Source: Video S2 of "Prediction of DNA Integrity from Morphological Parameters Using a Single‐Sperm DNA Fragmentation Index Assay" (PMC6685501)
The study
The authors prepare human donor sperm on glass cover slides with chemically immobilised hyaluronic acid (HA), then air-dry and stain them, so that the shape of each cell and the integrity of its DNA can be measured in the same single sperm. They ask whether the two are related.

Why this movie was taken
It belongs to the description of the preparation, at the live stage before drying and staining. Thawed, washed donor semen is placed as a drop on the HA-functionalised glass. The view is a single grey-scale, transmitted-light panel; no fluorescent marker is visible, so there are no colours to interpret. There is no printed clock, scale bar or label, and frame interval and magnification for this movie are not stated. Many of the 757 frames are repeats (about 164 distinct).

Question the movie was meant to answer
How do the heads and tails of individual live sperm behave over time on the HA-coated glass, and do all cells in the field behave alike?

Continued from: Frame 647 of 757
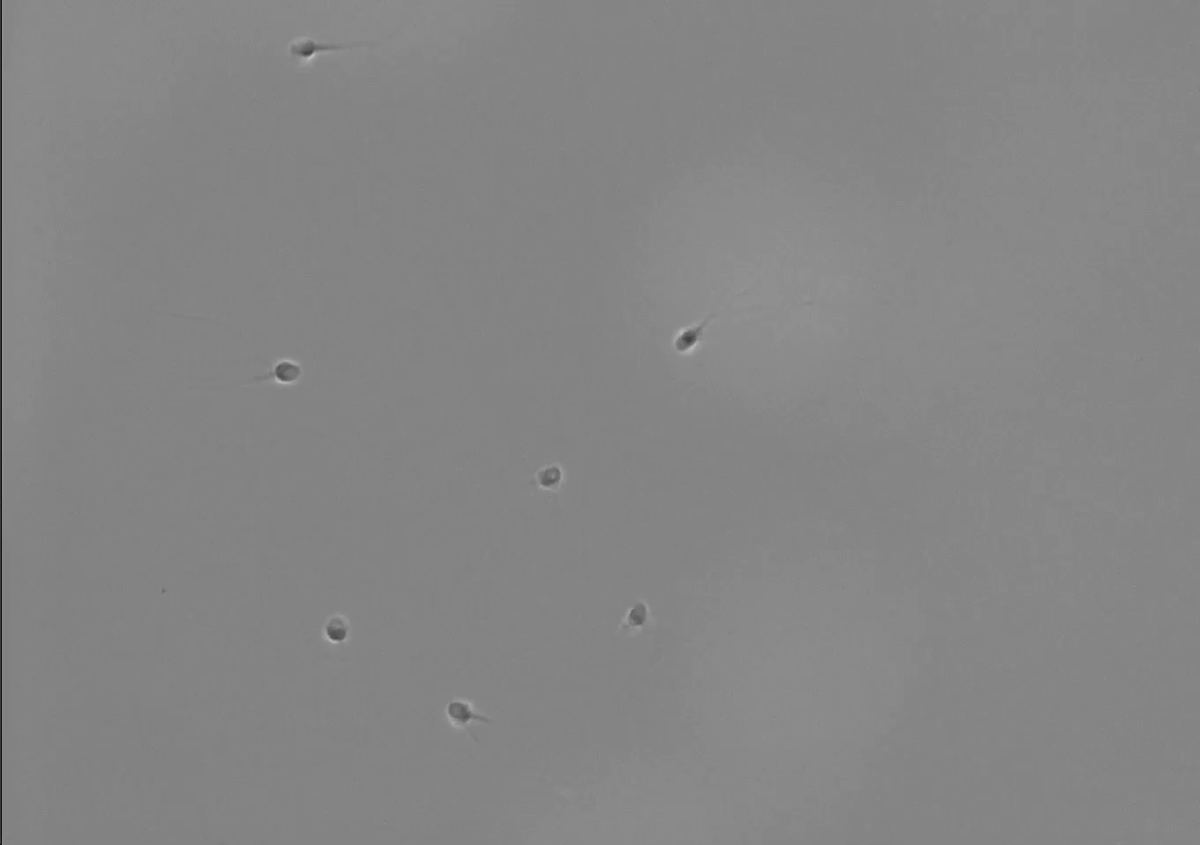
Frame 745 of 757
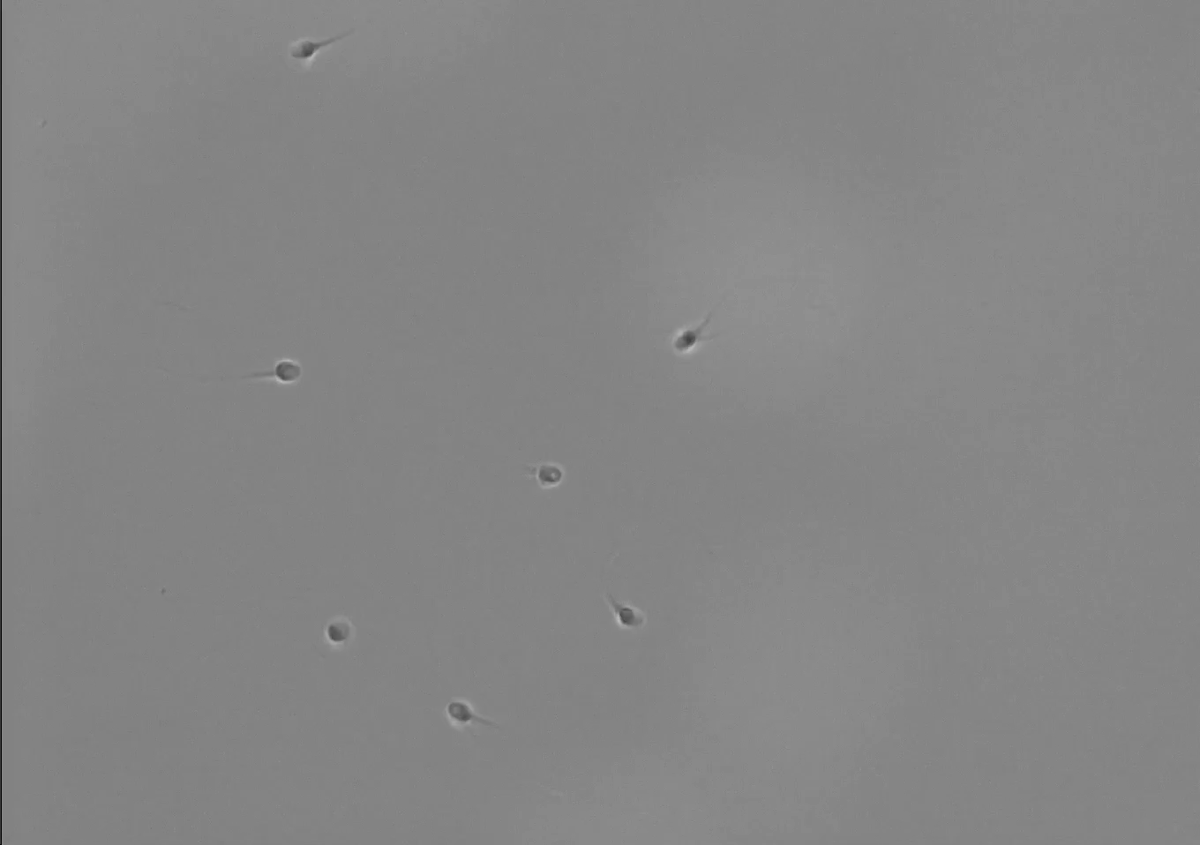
The hold on the heads outlasts this stretch of beating: all seven sperm remain attached, and several still turn on the spot. The lower-left cell makes most of another circle anticlockwise, its tail base passing from below, through the right and the top, to the left flank, while the head centre stays fixed; its tail is hidden at the end. The left-hand cell pauses: its tail rises to the upper flank and returns. It has nevertheless come right round, since its tail again points left as it did in the first view.

The central head goes on turning clockwise by well over half a right angle, with some rocking, ending with its tail base facing left and its pale spot turning with it. The uppermost cell's creep has nearly stopped although its tail still swings, so its bonds probably resist thrust better for now.

The freed sperm shifts about half a head length toward the central cell while alternating between oval and tapered. Its far flagellum passes from the right to above, arcing back around the head, so its circling continues and its loose hold survives strong bending. The tapered and bottom cells sweep their tails repeatedly around nearly fixed heads.

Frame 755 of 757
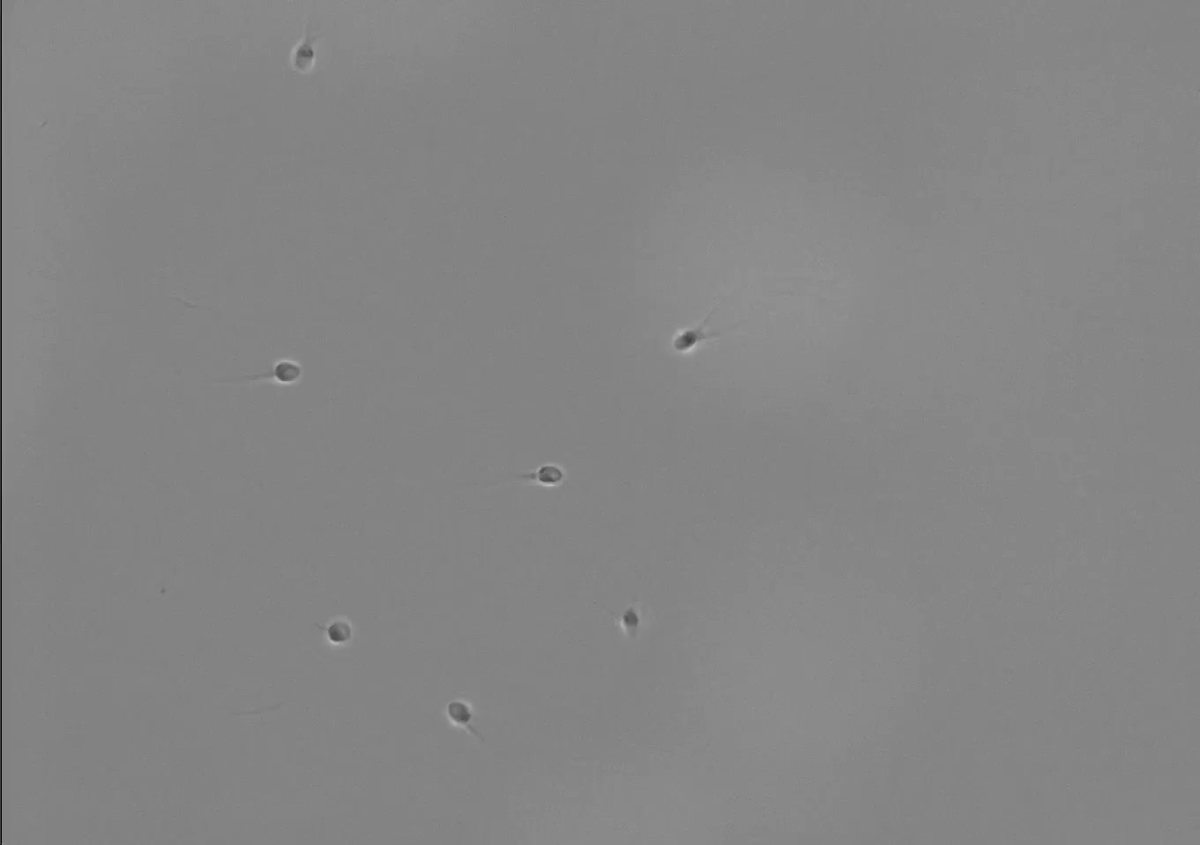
The sperm end the movie still alive and still tethered, with every head within a fraction of its own length of where it was. The lower-left cell's flagellum, hidden last time, shows again: its base emerges on the left flank, and a faint filament farther out is probably its far end. Its absence therefore reflected focus or beating, not arrest.

The two loosest cells turn most in this short stretch. The uppermost swings its head and tail together by roughly half a right angle with little travel, and the freed sperm rolls or tilts to a narrow profile as its neck turns upward. The central head also looks narrower and its pale spot fainter, probably from a slight tilt. The bottom tail swings modestly, while the left-hand cell barely changes.

The cells thus share active flagella but differ in hold, from firm anchoring, through contacts that stay in place yet let the cell spin, to slipping and circling, one detachment, and one swimmer never caught. Without an uncoated control, this movie cannot attribute those holds specifically to HA.

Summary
Human sperm drive themselves with dynein-powered flagella. Here, attachments to HA-coated glass convert that drive into swinging, spinning, circling or slipping. No clock is given, so times are frame numbers. Seven attached cells beat throughout. The tapered and bottom heads barely moved or turned between frames 1 and 755. The lower-left head also stayed in place, but its cell spun anticlockwise between five and a half and six times. The left-hand cell turned the same way once: its tail went from left, through below (97), right (183) and above (493), back to left by 647. The uppermost cell turned anticlockwise a little over twice while its head looped and slipped within about one and a half head lengths. The central cell turned clockwise by about three-quarters of a circle, mostly after 427, and slipped about one and a half head lengths. The cell beside the central one crept until 215, probably detached between 241 and 277, lifted off again by 343, then held loosely and circled anticlockwise about three times. An eighth sperm entered by 497, swam through uncaught and had almost left by 551.

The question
The movie answers partly. It clearly shows that the cells do not behave alike. Most heads are held while their tails keep beating, but holds range from firm (tapered, bottom), through fixed in place but free to rotate (lower-left, left-hand), to slipping while turning (central, uppermost). One attachment probably failed (241–343) and was later regained as a loose, circling hold, and one sperm swam past (497–551). Beat frequency and true speeds cannot be measured without a time base, and many frames repeat. HA-specific binding is not shown, because there is no uncoated control, and no DNA measurement links behaviour to integrity.

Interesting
1. Held neighbours turned in opposite senses, and the freed cell probably reversed its own: its neck went roughly once round clockwise up to its release (to about 293), and the cell circled anticlockwise after it settled. Its flagellum also changed from a dark to a pale line as it settled (325–335), so it probably lay at a new height. In other work, tethered human sperm revolve because the beat is asymmetric (PMC5680276). A fixed asymmetry with either head face toward the glass would give either sense; that is a guess. I am confident of the turning after 343, less so of the earlier clockwise turn. High-speed tracking of flagellar curvature and head face, with and without CatSper inhibition, would test it.

2. One sperm let go after repeated deep, one-sided bends, then regained a loose hold. Strong bending may break a few weak bonds. Detachment is likely; its cause is a guess. Uncoated glass, soluble HA competition or hyaluronidase would test bond type, and many detachments could be matched to preceding bends.

3. The central head's pale spot turned with the head through about three-quarters of a circle, so it belongs to the cell and may be a nuclear vacuole. I am moderately sure; an optical effect remains possible. High-resolution interference contrast, then DNA staining of the same cell, would show whether it marks altered chromatin.

